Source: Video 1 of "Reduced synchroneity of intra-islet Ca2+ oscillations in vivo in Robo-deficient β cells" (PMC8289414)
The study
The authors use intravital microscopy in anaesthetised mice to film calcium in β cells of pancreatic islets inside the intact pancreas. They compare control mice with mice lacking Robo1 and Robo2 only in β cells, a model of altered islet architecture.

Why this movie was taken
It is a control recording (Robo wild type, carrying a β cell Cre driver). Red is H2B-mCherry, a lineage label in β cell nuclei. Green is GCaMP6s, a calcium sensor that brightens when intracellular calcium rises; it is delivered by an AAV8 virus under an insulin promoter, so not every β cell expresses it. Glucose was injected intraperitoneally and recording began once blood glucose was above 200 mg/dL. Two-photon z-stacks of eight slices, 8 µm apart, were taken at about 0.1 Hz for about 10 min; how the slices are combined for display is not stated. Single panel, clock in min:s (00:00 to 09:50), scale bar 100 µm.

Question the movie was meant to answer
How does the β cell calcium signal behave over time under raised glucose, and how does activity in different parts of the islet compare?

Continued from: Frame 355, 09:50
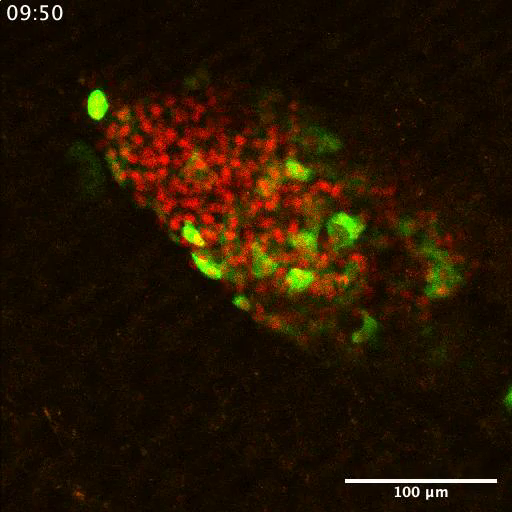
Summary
Under raised glucose, β cells probably cycle slowly: metabolism closes K-ATP channels, depolarisation opens voltage-gated calcium channels, and gap junctions recruit neighbours. Later, K-ATP channels probably reopen and pumps clear the calcium. GCaMP6s reports only the calcium part of this cycle.

The recording opens on what is probably the end of an upstroke. Calcium falls from 00:50 to a trough by 02:10 to 02:50, then surges at 03:00, 06:00 to 06:10 and 09:00 to 09:10. High phases last about a minute, with later falls beginning near 04:00, 07:00 and probably 09:50. Each upstroke takes one or two 10 s samples, whereas falls decay with time constants of roughly 20 to 45 s in most cells, so the rhythm is asymmetric with a period near 3 min. Similar islets show slow oscillations of about 3 to 5 min in other work (PMC11820133). The islet drifts about 6 µm in the first 3 min and then about 1 µm or less; the dim neighbouring structure never cycles, so movement explains only flickers such as those at 00:20, 06:40 and 09:30. The last fall was not followed to its end.

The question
The movie clearly shows that β cell calcium oscillates under raised glucose, and that distant regions of this control islet pulse together. The tip cell and far end, some 250 µm apart, both follow every full cycle.

Regions differ slightly in timing. The far end and lower margin lead the tip at 06:00 and 09:00, the tip half is last to fill at 03:00, and the far end drops ahead of equally bright interior cells in all four falls. With 10 s sampling and sequential slices, a wave cannot be firmly separated from scan timing. Most tip-half β cells carry too little sensor to judge. With one islet and no mutant here, the movie cannot show that architecture causes the synchrony. A Robo-deficient islet filmed at the same rate, shown by the authors as an unsynchronised example, has a median correlation between regions of about 0.6 against 0.94 here, but other mutant islets stay synchronised.

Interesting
1. The far end, lower-margin cells and a small upper-flank cell tend to rise early and fall early. In isolated islets, leader β cells depolarise and repolarise first and lie at the islet periphery, though their position often shifts between cycles (PMC11820133). Cells in later-scanned slices would show the same pattern. Against scan order alone, the upper-flank cell and the tip-half flank flicker together with movement, suggesting similar depth, yet differ in timing. Moderate to low confidence; test with fast single-plane imaging or reversed slice order.

2. Calcium rises in seconds but falls over a minute or more. Firing may dwindle gradually, with ER release prolonging calcium. The asymmetry is secure in this islet but not general: another control islet in the study rises over about a minute or more. Test with membrane-voltage and ER-calcium sensors, or SERCA block in isolated islets.

3. A cluster among the tip-half nuclei is barely visible in the first high phase and brightens with each cycle. Its calcium swings may be growing, or slow tissue movement may be carrying it into the imaged slices. Low confidence; test with full-depth stacks.

4. The bright cell outside the islet shows no 3 min cycle. It is not saturated and shows no obvious labelled nucleus, but it is cut off by the edge of the recording. It could be an uncoupled cell or not a β cell at all; test with insulin and connexin 36 staining.

